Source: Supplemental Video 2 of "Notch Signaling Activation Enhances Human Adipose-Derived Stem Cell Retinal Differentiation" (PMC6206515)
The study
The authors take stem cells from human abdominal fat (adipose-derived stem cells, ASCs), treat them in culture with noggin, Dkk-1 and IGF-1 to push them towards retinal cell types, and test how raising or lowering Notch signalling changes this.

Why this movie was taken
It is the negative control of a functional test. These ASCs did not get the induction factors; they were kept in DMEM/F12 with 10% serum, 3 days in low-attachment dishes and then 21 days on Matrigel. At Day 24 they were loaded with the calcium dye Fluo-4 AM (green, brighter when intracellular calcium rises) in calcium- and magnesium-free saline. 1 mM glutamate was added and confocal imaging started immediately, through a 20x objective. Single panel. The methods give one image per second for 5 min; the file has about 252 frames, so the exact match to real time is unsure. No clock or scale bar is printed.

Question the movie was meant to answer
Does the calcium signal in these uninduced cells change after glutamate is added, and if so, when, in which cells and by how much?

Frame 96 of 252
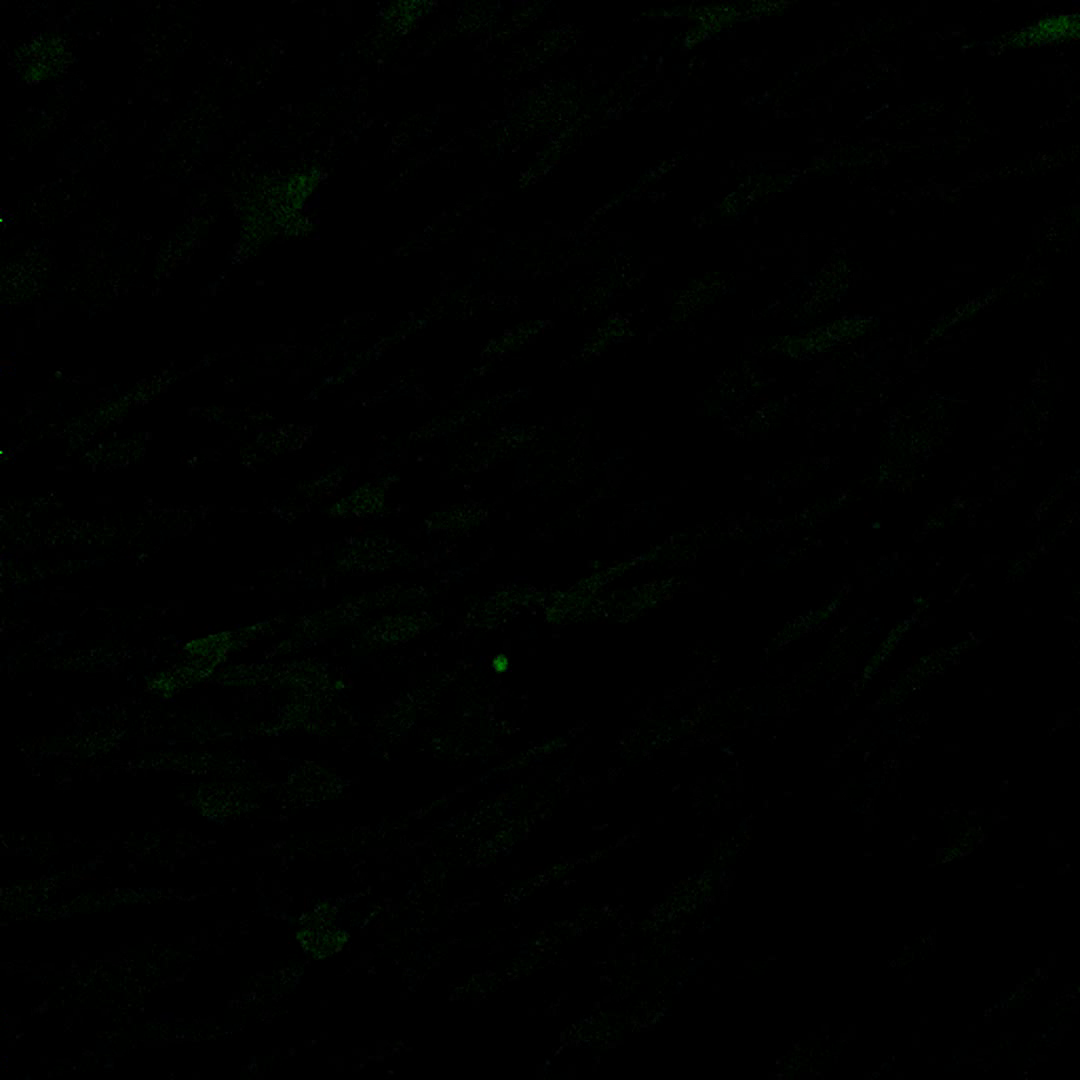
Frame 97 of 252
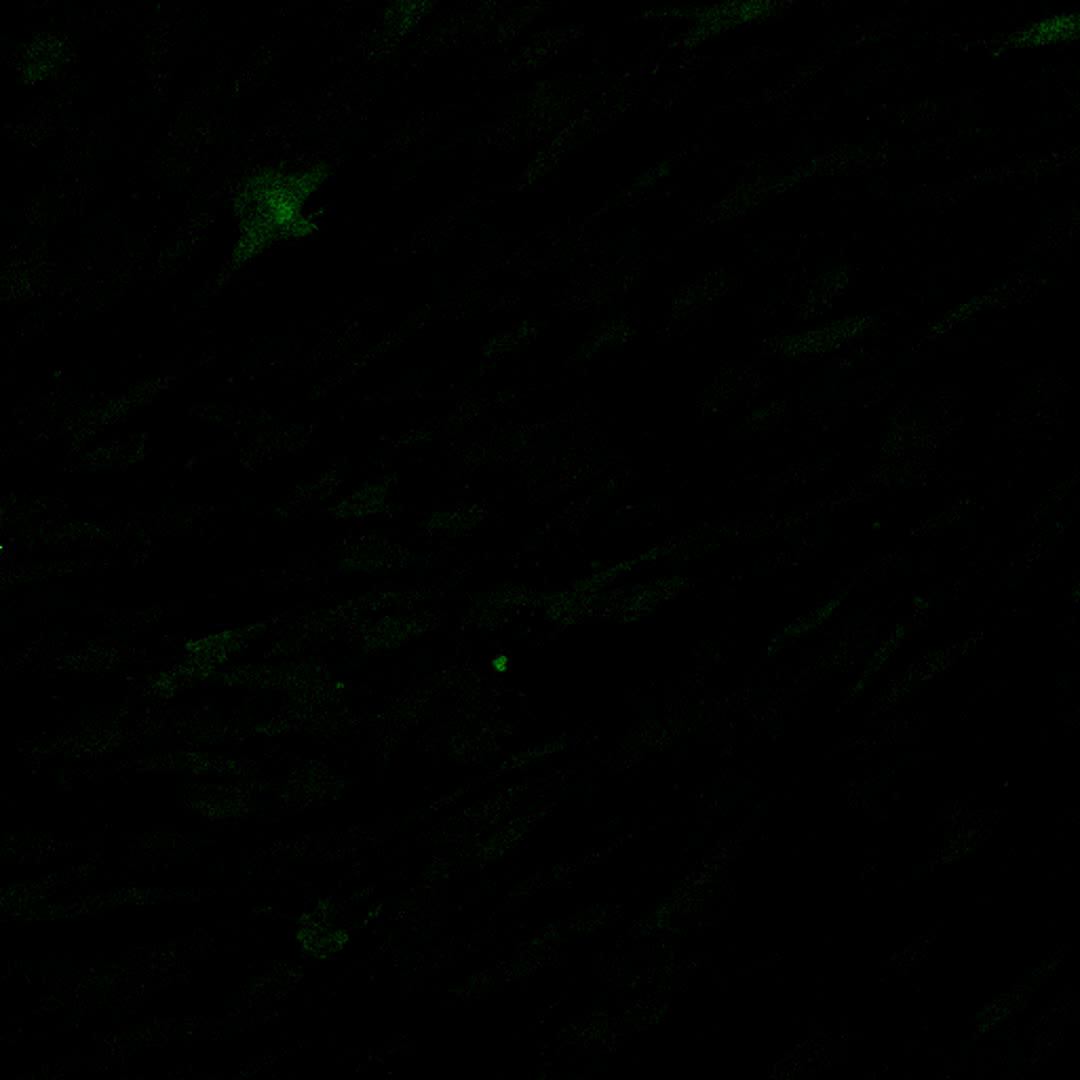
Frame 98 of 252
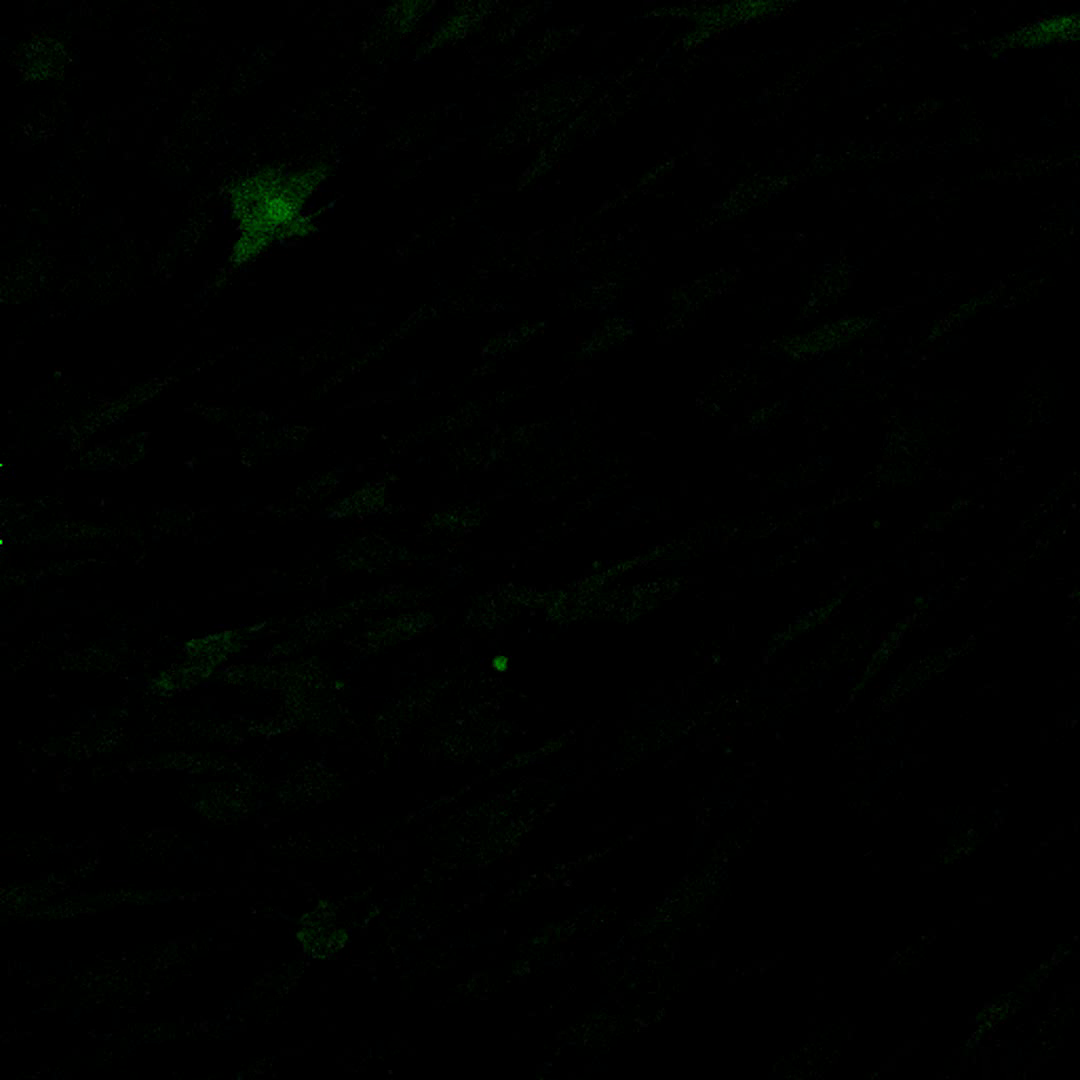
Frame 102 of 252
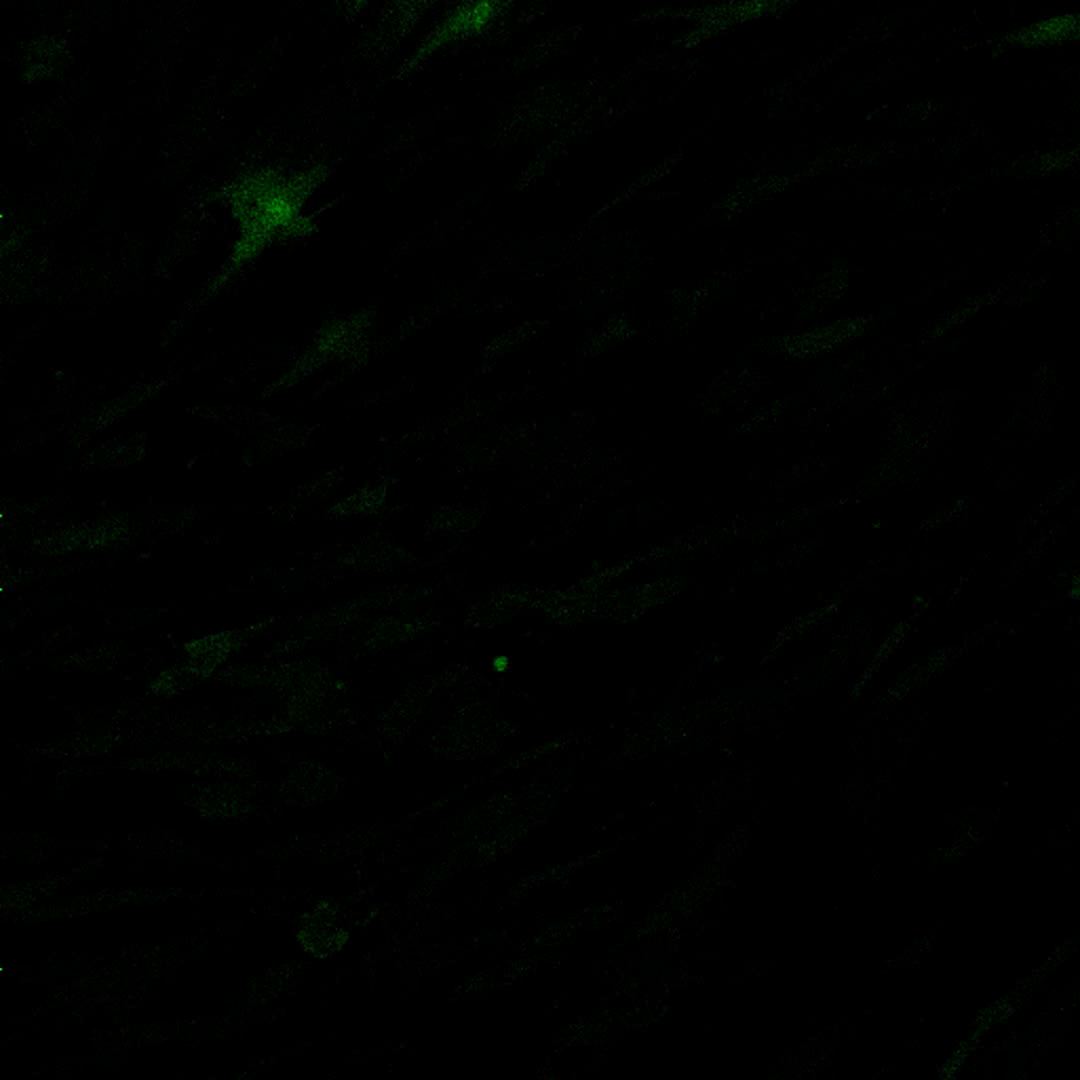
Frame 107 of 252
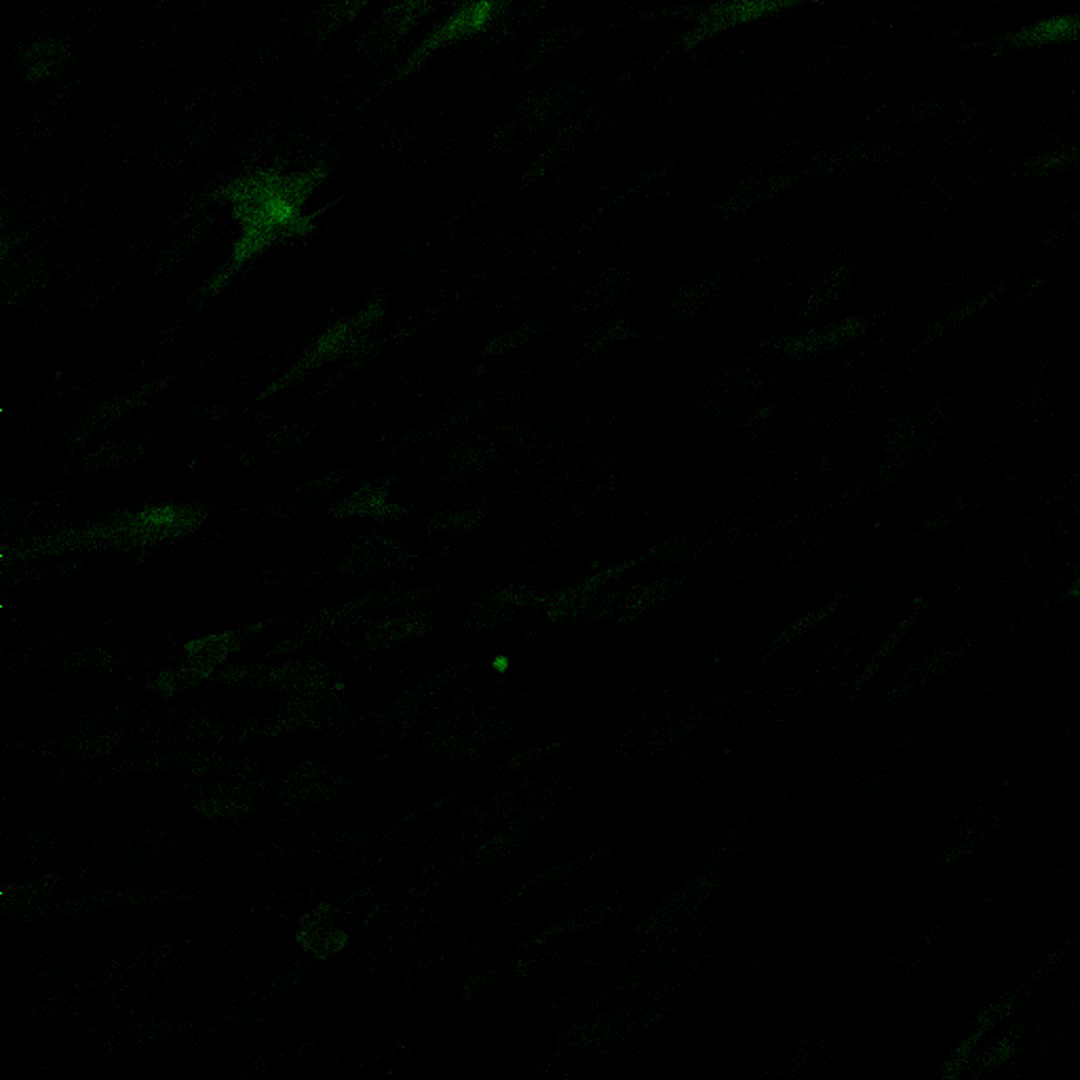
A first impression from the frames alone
Uninduced negative-control cells make strong calcium rises after a long shared silence. Seen: no distinct rise for about 88 frames, then roughly twenty cells respond, most within frames 89-108, on opposite sides of the field, with no clear travelling front. Known: glutamate receptors usually act within seconds, and adipose stromal cells can oscillate spontaneously (PMC5397732). Inference: the clustering after a long lag looks less like independent spontaneous firing and more like a slowly building shared condition. Candidates are late glutamate arrival, accumulating ATP, stress from calcium-free saline, or accumulated light dose. It matters because the control is active but not clearly through fast glutamate receptors.

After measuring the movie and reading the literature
Some control cells respond late, close in time
In one dish of untreated fat stem cells used as the control, about 18 of roughly 100-127 visible cells each show one calcium rise after about 88 quiet frames, 13 of them starting within 20 frames; the source figure partly shows this, and no test here can say whether glutamate caused it.

The cause cannot be tested here: there is one control movie, with no saline-only addition, untouched dish or blocker. What follows is timing in one dish.

The observation holds. Uninduced human fat-derived stem cells are flat for about 88 frames. Then 18 regions, of roughly 100-127 visible cells, brighten; 15 start by frame 116 and three at 134-144. They lie mainly on the upper border, left third, right edge and lower right corner, and 11 of 18 are within 60 pixels of an edge. Each makes one rise, fast up (median 4.5 frames) and slow down (half-width 48 frames). The control field does not move, and no frames repeat or saturate.

Thirteen of 18 onsets fall in one 20-frame window, which a constant-rate process did not give in 20,000 draws, and thinning to nine events leaves this intact. The silent start is weaker evidence: if the cells form only six independent groups, p is 0.08-0.10. No front or neighbour spread was found, though 18 events give little power. This supports the reader's 'shared condition' without identifying it.

The reader's step from lateness to 'not clearly fast glutamate receptors' is weaker. The induced dish also waits, to about frame 33-38. Fig 4b places glutamate at 1 min, while the Methods say imaging started at once. Matching lit cells to Fig 4a by eye gives about 1 s per frame, with frame 1 near 17 s; Fig 4b implies another offset. Control latency is roughly 75-110 s (inference).

In both movies non-responders dim by 15-20%, starting near frame 85 in control and 27 in induced, just before each dish's first rises. In control the dimming is uneven, 10% bottom-left against about 20% elsewhere, and the bright dot shows no step. Arriving solution would fit; so would video compression. It needs raw files.

The best reading is ordinary: a minority of uninduced cells answer the addition, probably from internal stores because the saline is calcium-free (inference). The nearest paper opened, PMC10889231, already reports glutamate responses in primary adipose stem cells. Such cells also oscillate spontaneously.

The source partly shows this: Fig 4a and 4b show late control rises and the text gives a mean of 134%, 'very weak', while the abstract says no response was observed. New here are only the count and the clustering. In this dish the control is later and sparser than the induced dish, not silent.

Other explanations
1. Spontaneous oscillation (about 15%). FOR: undifferentiated ASCs oscillate, 89% in one study, asynchronously, about 128 s between peaks in the cell shown; at 21 days fewer than 50% do, with longer intervals, so one rise per cell in 252 frames is not by itself contrary; with few coupled groups the silent start is p=0.08-0.10. AGAINST: 13 of 18 onsets in 20 frames.
2. Late arrival or disturbance from the addition (a sub-form of the best explanation, perhaps half of it). FOR: non-responders begin to dim near frame 85 in control and 27 in induced, a few frames before each dish's first rises. AGAINST: no image shift, no step in the bright dot, uneven dimming across the field, and video rate control could dim faint texture. A lead only.
3. Released ATP building up (about 15%). FOR: functional P2Y receptors; autocrine ATP loop cited for ASC oscillation. AGAINST: no neighbour or planar spread. ATP was not measured.
4. Calcium-free stress or light dose (about 10%). FOR: common timing. AGAINST: signals fall back; most cells never rise. Untested.
5. Artefact (about 5%). AGAINST: cell-shaped rises at different frames in a stable field.

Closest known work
Nearest: PMC10889231 (opened, passages): primary adipose MSCs respond to 10 uM glutamate with a calcium rise in a portion of cells. Same: uninduced ASCs can answer glutamate. Differs: dose; no late clustered onset in the passages read. Left as new: only the count and clustering (18 regions, 13 in 20 frames, one dish).
PMC6206515 (opened): the source; plots a late control rise but not the count or clustering.
PMC4999807 (opened, passages): asynchronous repeated oscillations in 89% of adipose MSCs, in medium with calcium.
PMC8533133 (opened, passages): fewer oscillating ASCs at 21 days, longer intervals, calcium present, no glutamate.
PMC6298923 (opened, passages): P2Y calcium responses in adipose MSCs; ATP added directly.
PMC4637909 (opened, passages): similar assay in periodontal ligament cells; control described as weaker; its figure not seen.
PMC10668113 (opened; no glutamate or calcium match).
Search abstracts only: PMC5011778 (6.9% respond to noradrenaline), PMC5397732 (spontaneous oscillation).

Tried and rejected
Planar front and neighbour spread, both movies: none found (main p=0.69 and 0.68; induced p=0.31 and 0.38). Induced pairwise distance against onset gap rho -0.07, opposite to spread, pairs not independent. Focus or stage shift at onset: no image shift in control; the induced movie's whole-image registration moves by about 0.5 half-pixel near frame 36 but only 0.05 once responders are masked. A 1.19 s/frame time base: rejected because cells with onset at frames 45 and 49 are unlit in the 60 s induced panel. One cell I judged lit at 90 s had onset 57, and two I judged unlit had weak onsets at 53 and 63, so the match rests on the bright cells. The bright-dot trace of a check was at the wrong place; a check corrects it. Fig 4a was matched by eye because figure pixels were not available to scripts. Low-amplitude regions in a check were not counted as responders.

